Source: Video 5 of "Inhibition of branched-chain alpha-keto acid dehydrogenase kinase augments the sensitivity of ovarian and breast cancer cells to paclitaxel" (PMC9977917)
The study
The authors inhibit BCKDK, a mitochondrial kinase that restrains breakdown of branched-chain amino acids, with siRNA or with the chemical inhibitors CMVA and DCBC, and test how cultured cancer cells respond to paclitaxel, a drug that targets microtubules.

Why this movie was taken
It is one of a set of example videos used to classify the behaviour of single cells. It shows MCF-7 human breast cancer cells treated with DCBC (100 µM) and paclitaxel (9.5 nM). According to the methods, the inhibitor was given for 48 h, then paclitaxel was added and images were taken every 17 min for 24 h. MCF-7 cells were chosen because they are flat in interphase, so rounding at mitosis is easy to see. Single greyscale panel; no fluorescent marker is mentioned. One second of video is stated to be 8.5 min of real time. No clock or scale bar is visible in the two frames seen.

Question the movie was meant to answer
How do the shape and division of individual cells change over time under the combined treatment?

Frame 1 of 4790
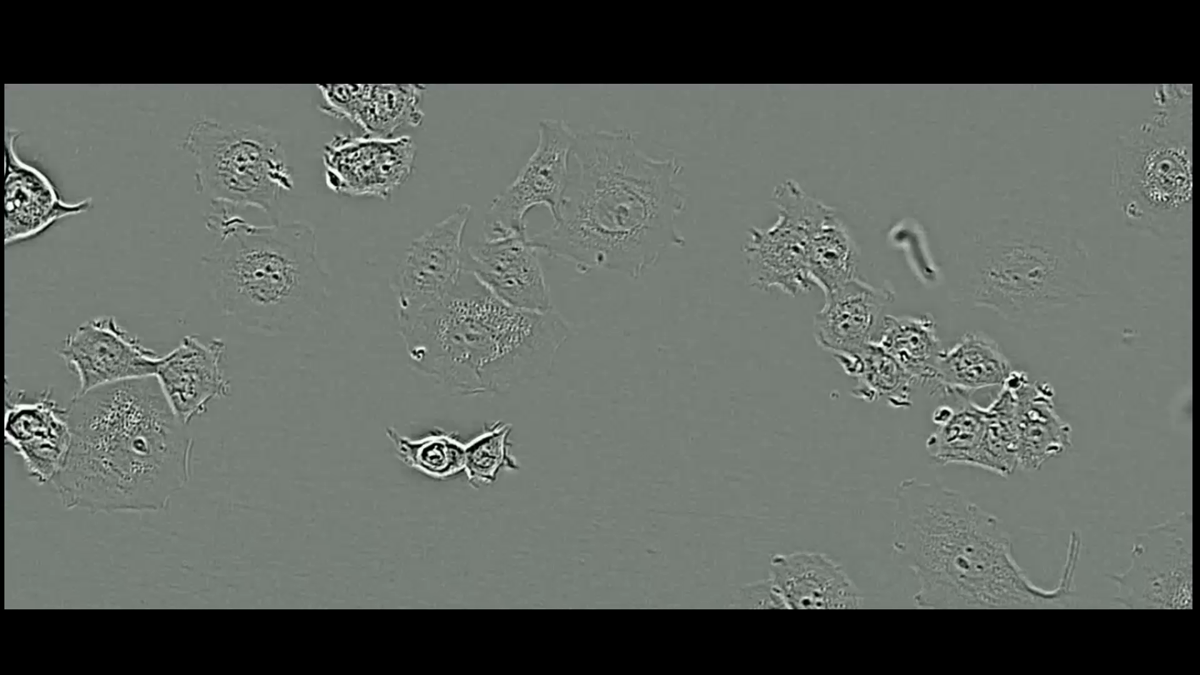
These MCF-7 cells are almost all in interphase: they lie flat on the substrate, many with a visible nucleus and dark nucleoli, and no cell is clearly rounded for mitosis. Normally, an entering mitotic cell loosens its adhesions and stiffens its cortex into a ball, while microtubules build a bipolar spindle. Once every kinetochore is attached, the checkpoint releases anaphase, and two daughters separate and flatten again.

Paclitaxel stabilises microtubules. In other work, low nanomolar doses disturb spindles, producing delayed, multipolar or failed divisions. BCKDK normally phosphorylates and restrains the mitochondrial BCKDH complex, so 48 h of DCBC should have increased branched-chain amino acid breakdown before paclitaxel arrived. Neither that metabolism nor the microtubules are visible here; the readout is how long cells stay round and whether they divide, slip back undivided or die.

The starting population is uneven. Small, thicker cells hold together in epithelial-like clusters with ruffled edges, beside very broad, thin cells. The broad cells may be polyploid or senescent, or simply well spread. A few compact, high-contrast cells are less spread, perhaps retracting, and small dense bodies on one cluster could be blebs or fragments. One frame cannot attribute any of this to the drugs.

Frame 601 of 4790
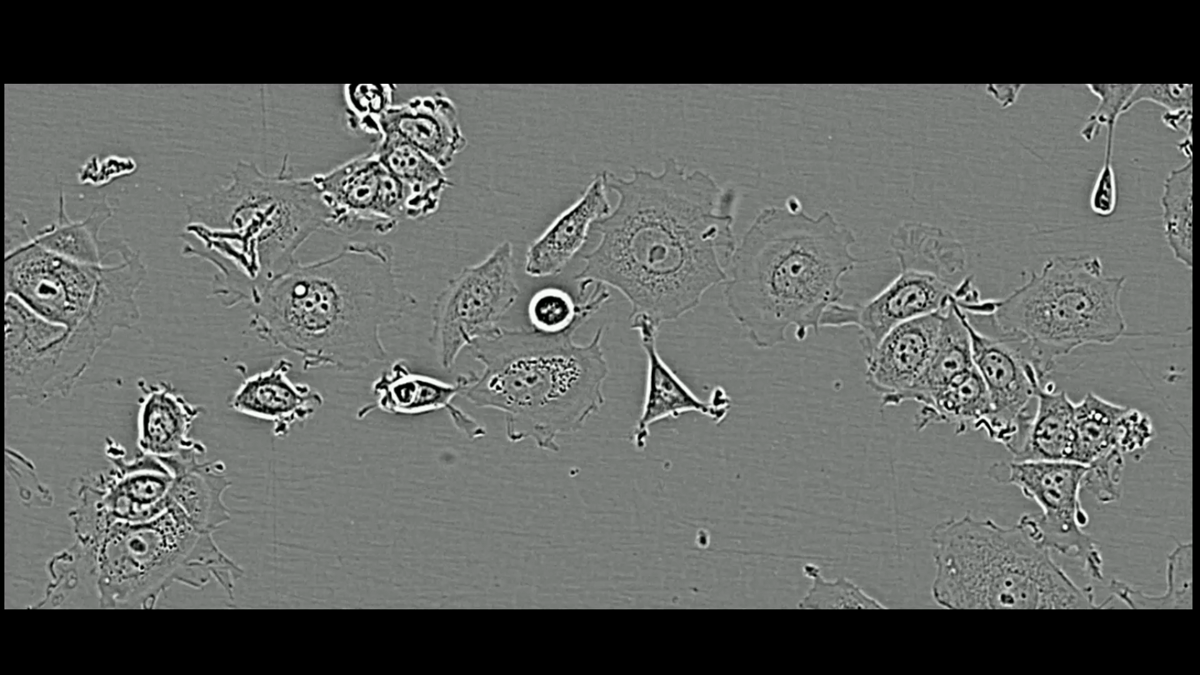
About 3 h in (my estimate from the stated playback rate), the first clear mitotic entry appears: a small cell flanked by flat neighbours has become a ball, leaving retraction fibres on its old footprint. It was still flat roughly half an hour before, so the rounding was fast, as expected when cyclin B–CDK1 disassembles adhesions and myosin tension and osmotic pressure swell the cell. Its dark centre is probably condensed chromosomes. How long it stays round will show whether its spindle satisfies the checkpoint.

The other cells are mostly crawling and reshaping. The two compact cells that began as a pair separated and wandered apart; one rounded, then re-spread as a single cell, probably weak adhesion rather than mitosis. The compact cell at the left edge also flattened, and another left the right-hand cluster and spread broadly, so compactness alone did not signal death, as "retracting" might have implied. I see no completed division or clear death yet. Without a control, these behaviours cannot be assigned to either drug.

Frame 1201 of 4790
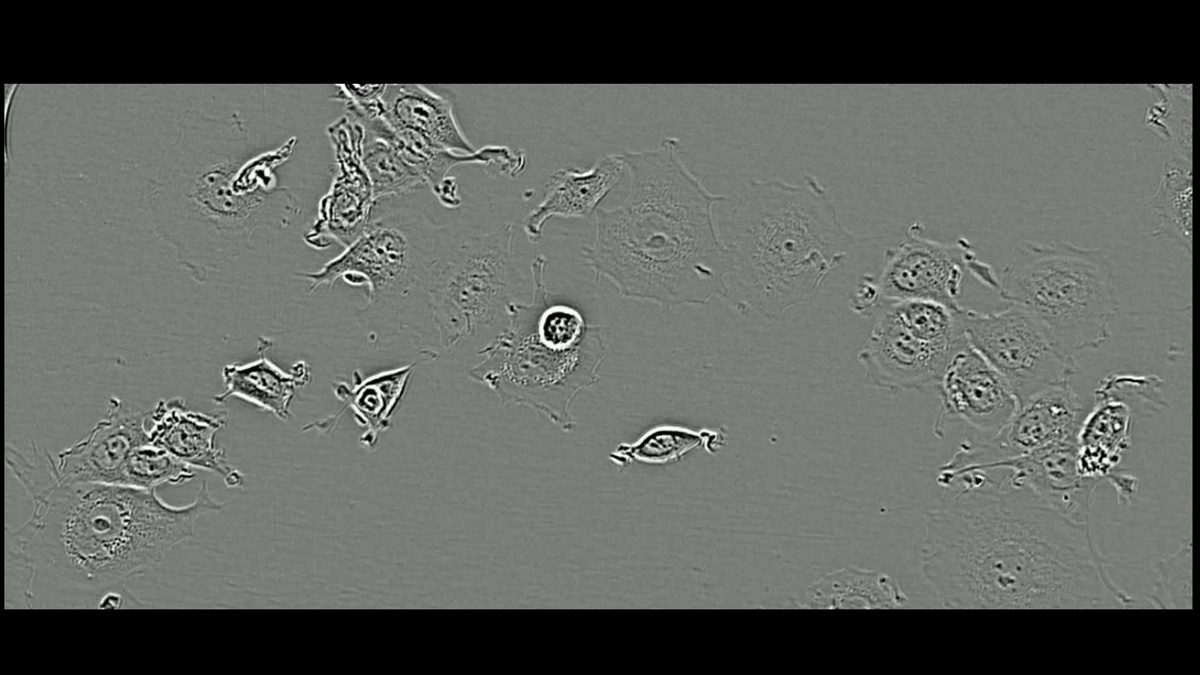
The rounded cell has now stayed in mitosis for just over 3 h (estimated from the playback rate), well beyond the hour or so usual for unperturbed cultured cells, so its checkpoint is probably still unsatisfied. In the authors' companion example of MCF-7 mitosis under the same two drugs, cells split in two roughly 35 to 70 min after rounding, so this cell is delayed even by that standard. It stays a ball, slides onto the edge of its granular neighbour, and shows no furrow or daughters. Its contents now look clumped rather than gathered into one plate, which would fit chromosomes scattered on a disordered spindle, though focus or viewing angle could mimic this. Paclitaxel-stiffened microtubules would explain such a delay by leaving kinetochores without stable, tensioned attachments; DCBC's contribution cannot be separated here.

Interphase cells keep moving. The broad cell with several nucleoli pulls in its thin margin, leaving concave edges between anchored tips, then crawls to the upper cluster, so its actomyosin and adhesion turnover still work. The solitary compact cell below rounds again, then re-spreads undivided, supporting weak adhesion over mitosis. No clear death is visible.

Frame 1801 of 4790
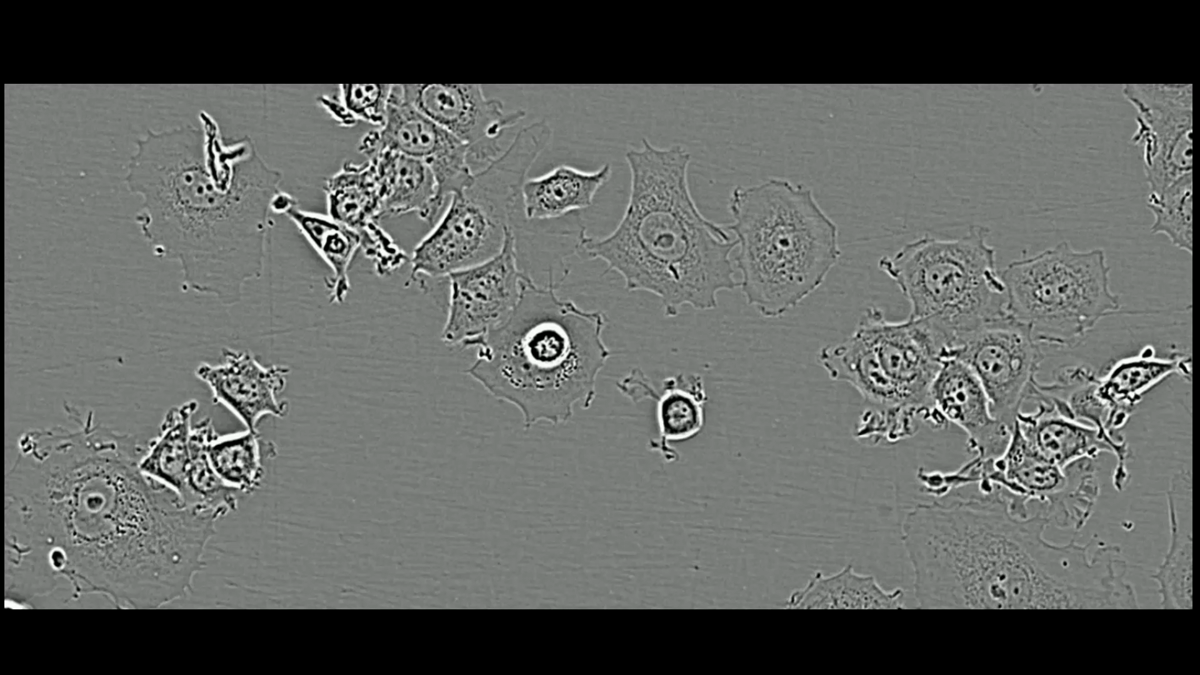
The rounded cell remains in probable mitotic arrest: about 8.5 h into imaging (my estimate), it has been a ball for nearly 6 h, with no furrow or daughters. An unsatisfied checkpoint would keep the anaphase-promoting complex inhibited and cyclin B high. The dark material inside now forms a small ring-like clump, possibly condensed chromosomes, but focus could produce this. The granular neighbour has spread around or beneath it, so the ball now lies over that cell's centre; MCF-7 cells can engulf neighbours by entosis, but this view cannot distinguish that from lying on top.

Two compact cells make the contrast clear. Each rounds briefly and re-extends undivided; one then crawls to the upper cluster, while the other is rounded again, so rounding alone does not mark mitosis. Their cycles probably reflect contractility exceeding adhesion. The broad cell at lower left re-spreads widely, and nearby flat cells draw together, so motility and contact formation persist. I see no clear death or completed division.

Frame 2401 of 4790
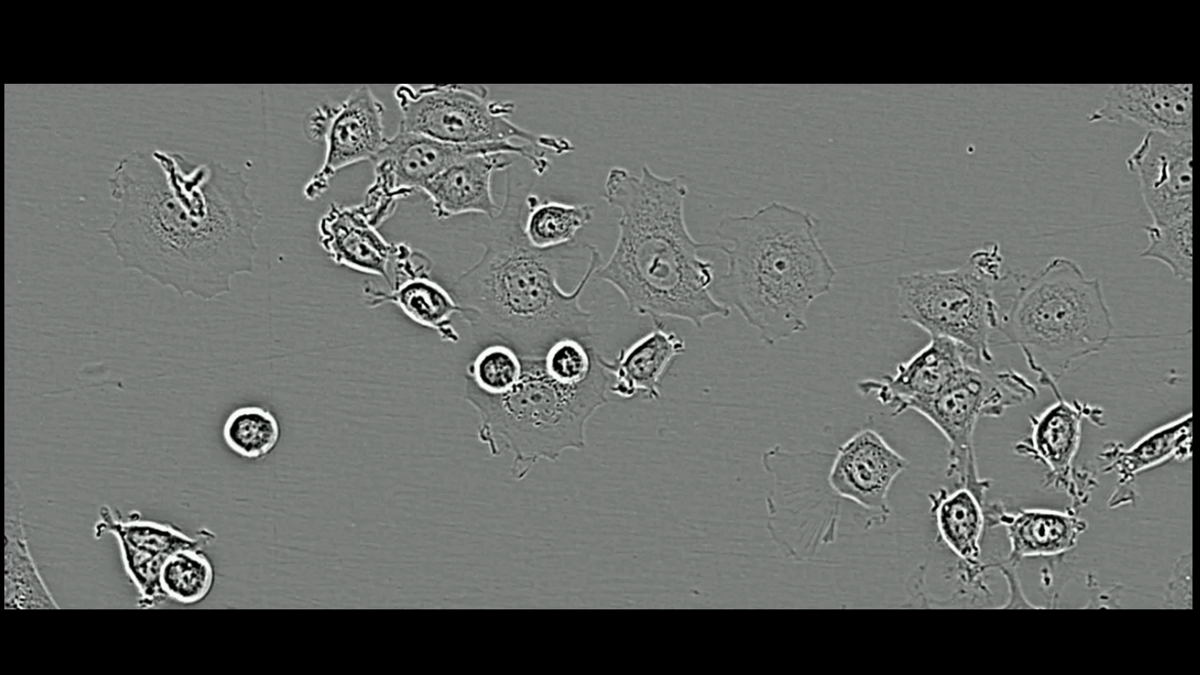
More MCF-7 cells are entering mitosis, while the first shows no sign of leaving it: about 11 h into imaging (my estimate), it has been a ball for over 8 h without a furrow. The similar ball beside it is not its daughter but a separate neighbour, which had dark internal strands, possibly condensing chromosomes, before it rounded. A cell in the lower-left cluster rounded early in this interval and has stayed round for more than 2 h, and the solitary cell above it rounded only recently. Such staggered entries fit an asynchronous population still reaching G2/M, with paclitaxel probably delaying spindle attachment once cells arrive.

The first ball has slid off the granular cell's centre to its margin, exposing that cell's nucleus, which favours lying on top over entosis.

The broad lower-left cell retracts abruptly into concave arcs between anchored ends and moves out of view, showing strong actomyosin contraction. The compact upper-left cell again rounds and re-extends. I see no completed division or clear death.

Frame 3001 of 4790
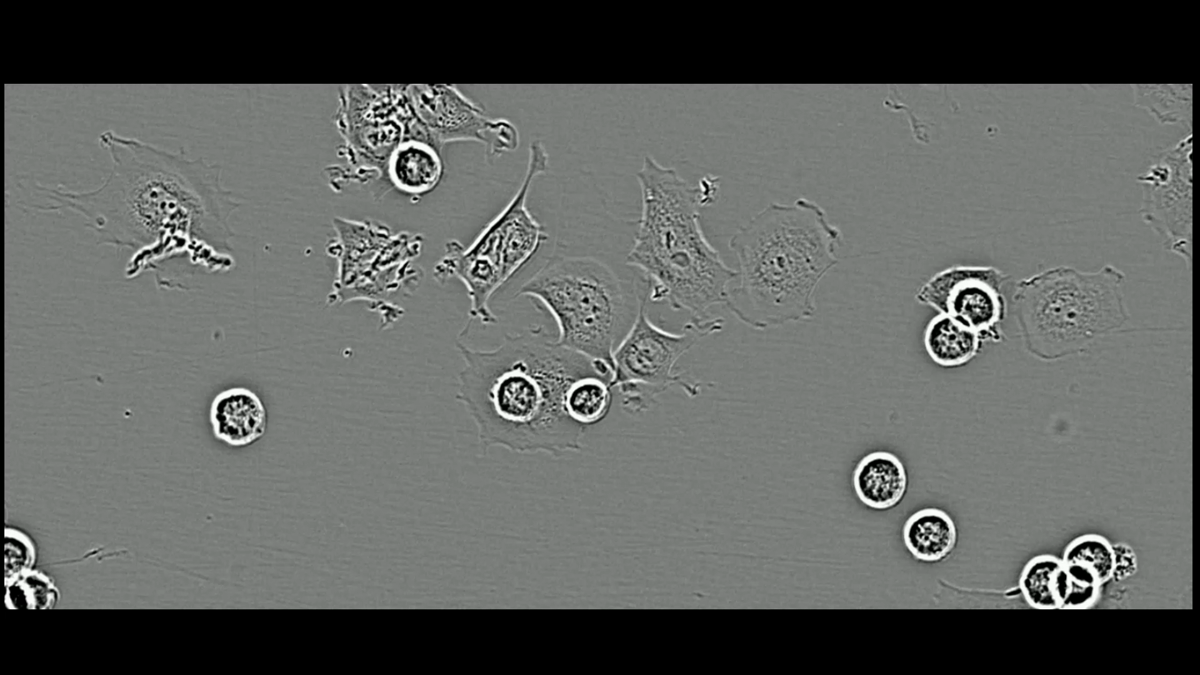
A burst of mitotic entry now dominates: about 14 h into imaging (my estimate), seven of the eight compact or moderately spread cells in the right-hand group have become balls, all within less than 2 h. The eighth is shrinking to a wedge against two of them. None of these seven re-spreads, unlike the earlier contractile cells, and their mottled contents suggest condensed chromosomes. Seven cells give seven balls, so no division is hidden. Paclitaxel arrest probably holds arriving cells in mitosis, so they accumulate; entry itself may be clustered because neighbours are related. At least one neighbour of the lower-left ball rounds too.

Rounding is not always entry, however. A cell in the upper cluster rounds, keeps its nucleoli, loosens for nearly an hour, then becomes a tight ball whose nucleoli fade only by about 14 h, the better sign of mitosis.

The solitary left-hand cell lengthens for about an hour, pinches slightly into a dumbbell, then returns to one ball. That could be a furrow that regressed or an unstable cortex during arrest. The first ball has been round for over 11 h, unfurrowed.

The broadest flat cells remain in interphase. I see no clear death.

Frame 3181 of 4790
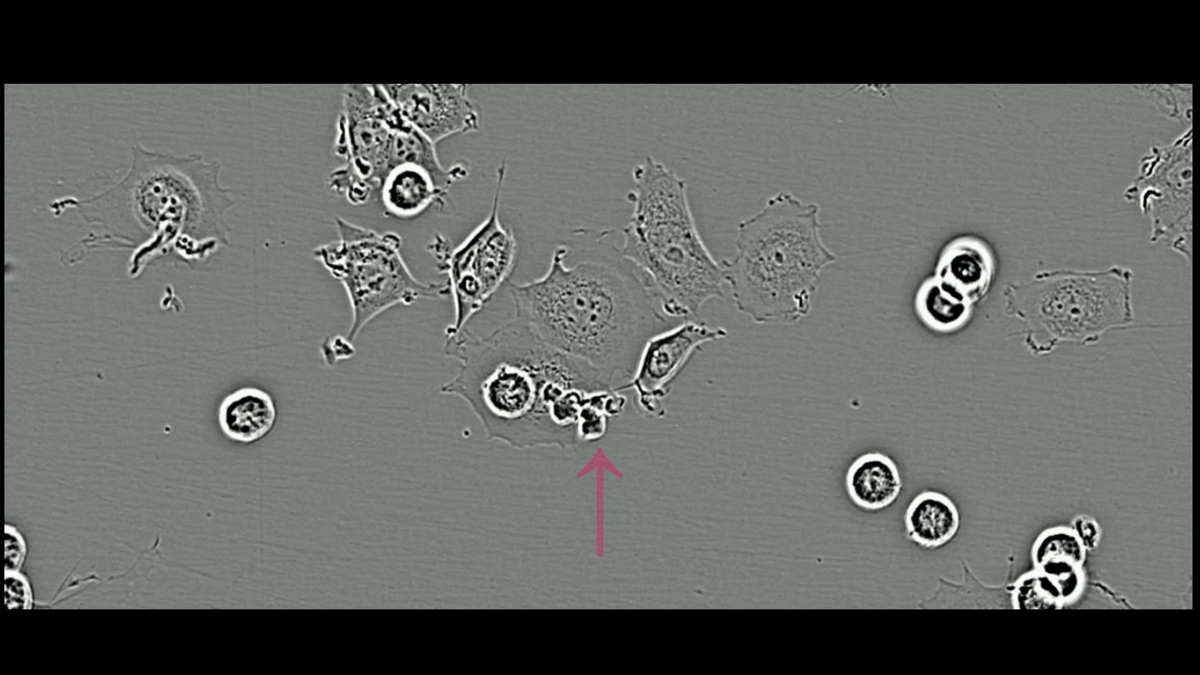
The first ball to round now tries to divide, about 12 h after entry (my estimate), and does so abnormally. It elongates and becomes irregular within one imaging step, then constricts into several dense, attached lobes over the next half hour; the authors' arrow marks this moment. Several furrows at once would fit anaphase on a multipolar spindle, which paclitaxel promotes: in other work, cells whose DNA separates in three or more directions often fail part of cytokinesis and make fewer daughters than poles (PMC10602348). The supplement lists this video as an example of cytokinesis that starts and then reverses, which favours attempted division here. By shape alone, the blebbing of early apoptosis would look similar. An exit after about 12 h is unsurprising for this line: MCF-7 cells held by a kinesin-5 inhibitor, with caspases blocked, slipped after 12.4 h on average (PMC3006339).

The larger ball on the same granular cell stays intact, so individual arrest tolerance differs. At the right, the wedge-shaped cell against two balls also rounds up, making eight. The flat cells keep crawling, arguing against general toxicity.

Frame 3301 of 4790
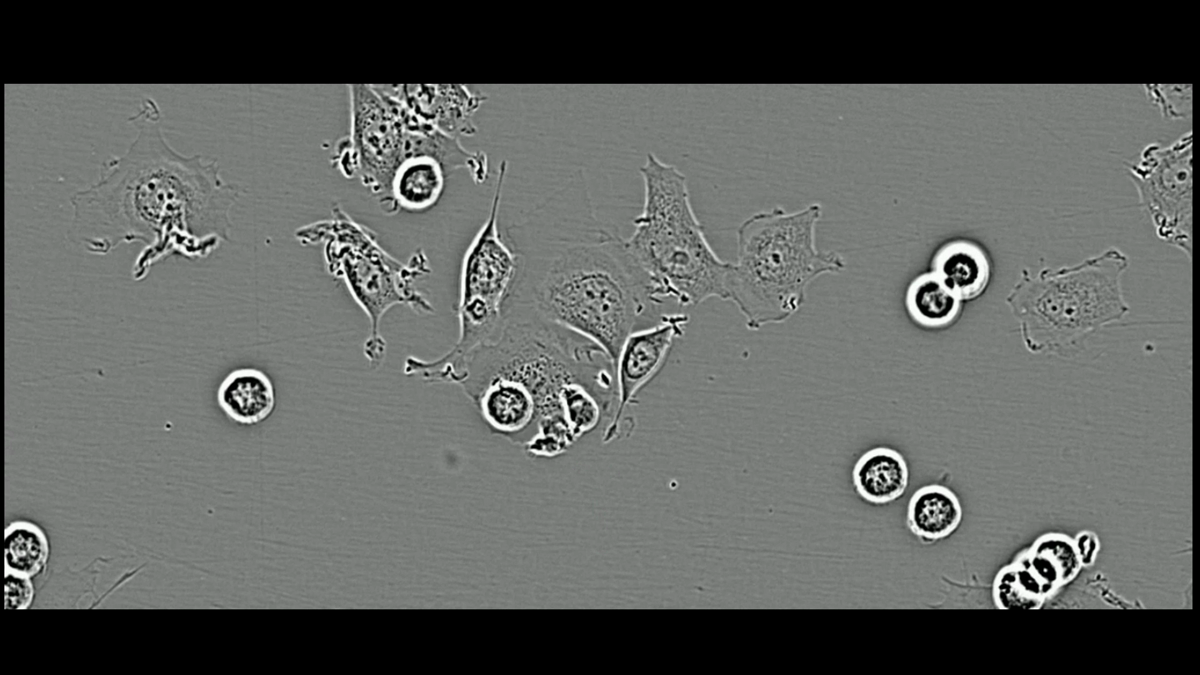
The dividing cell is resolving its many lobes into fewer, unequal products. Over about half an hour (my estimate) the lobes consolidate instead of disintegrating: within roughly one imaging step several dense lobes become two main rounded bodies. The larger shows nucleus-like internal detail, and the smaller flattens with a ruffled edge against the granular cell. Apoptotic bodies usually shrink or scatter, so this fits a late, abnormal mitotic exit in which some furrows complete and others regress. Such partial cytokinesis failure is common after multipolar anaphase in other cells, where three-way divisions often yield two daughters (PMC10602348). The products would then carry unequal, missegregated chromosomes, though no DNA marker shows that here. A dying cell whose blebs are merging is less likely but still possible; continued spreading or fragmentation would decide it.

The other balls stay round without furrows, so their checkpoints probably still hold. Flat cells remain motile: the spindle-shaped cell sends out a long protrusion, and the cell to its left contracts, then elongates again.

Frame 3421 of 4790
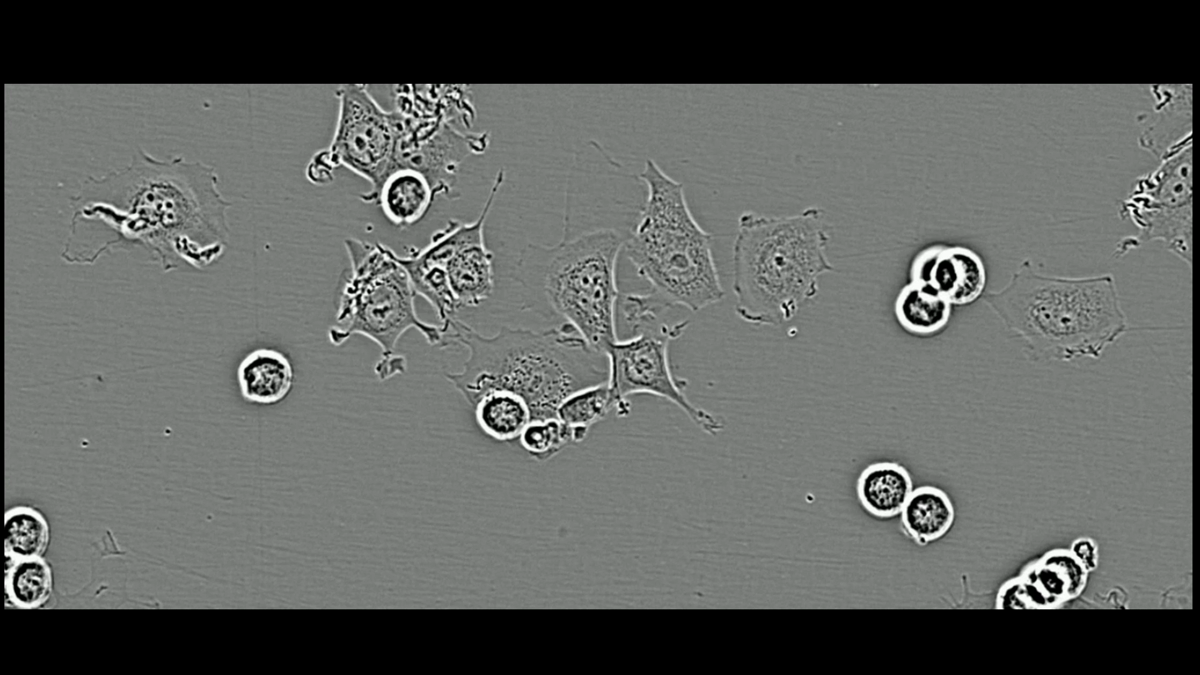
The first cell to arrest has now left mitosis alive as two unequal products. Over about half an hour (my estimate), its two main bodies first round up separately. The one nearest the spindle-shaped cell then flattens into a small wedge against the granular cell, with nucleus-like detail inside. Re-adhesion and spreading fit falling CDK1 activity and rebuilt focal adhesions; an apoptotic body would not be expected to spread like this. Its partner stays rounded and lobed, so the division looks unequal, probably with missegregated chromosomes, and that part could still die.

In the upper right cluster, two nearly full-sized, overlapping outlines emerge where one ball was visible. Without any furrow or elongation, this is more likely the eighth cell sliding out from a stack than a division.

The other balls remain round, suggesting continued arrest. Among interphase cells, the spindle-shaped one broadens into several protrusions, while its left-hand counterpart shortens and contacts a neighbour, so migration persists.

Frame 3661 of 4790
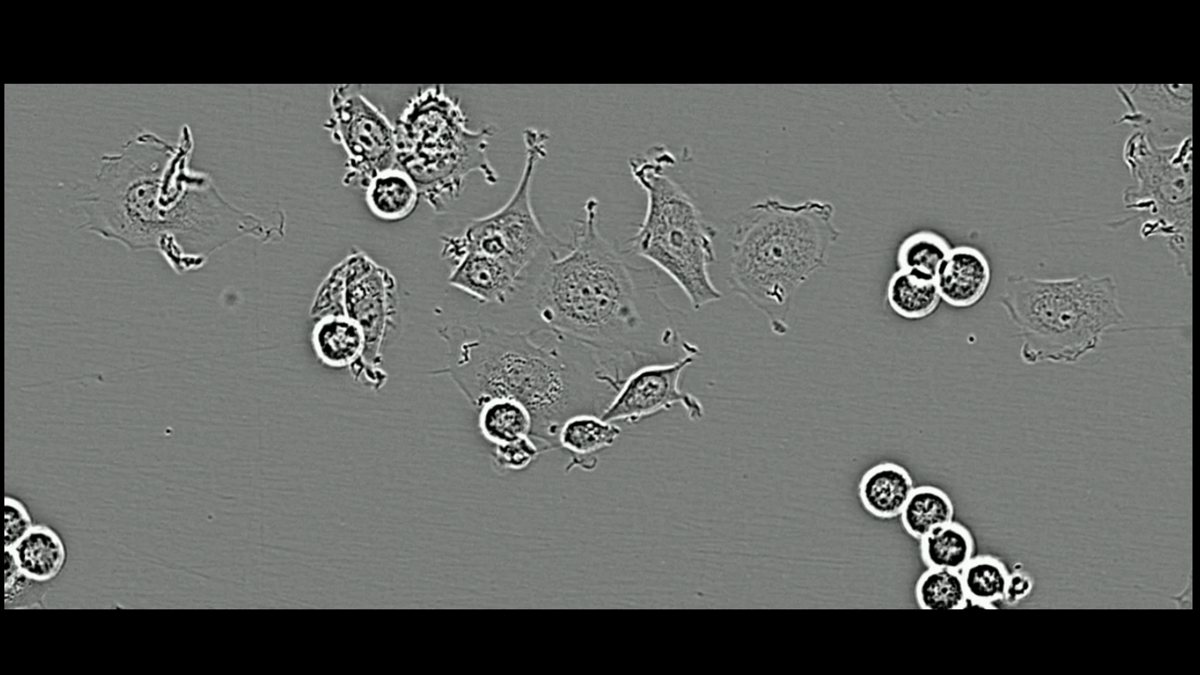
The first cell to arrest is dividing into two parts that have separated but may not have cut their last connection. Over about 70 min (my estimate), its wedge-shaped product pulls away from its partner, draws into a small ball, then re-spreads as an oval with a short protrusion. A thin strand stretches between the two bodies once they part, either an intercellular bridge awaiting abscission or a retraction fibre; a bridge would leave cytokinesis reversible. Loss and recovery of adhesion suggest that actomyosin is working. The partner stays small and lobed beneath the larger ball, so its fate is still open.

The other balls remain unfurrowed, consistent with continued arrest. At the right, the overlapping trio resolves into three full-sized balls, supporting the stacked eighth cell over a division. Within the last imaging step or so, the solitary left-hand ball shifts against a flat cell and the lower balls form a chain, probably because rounded cells hold on weakly and move passively while cell–cell contacts catch them.

A cell in the upper cluster contracts and its margin becomes densely ruffled; this could precede rounding or death, or simply be retraction.

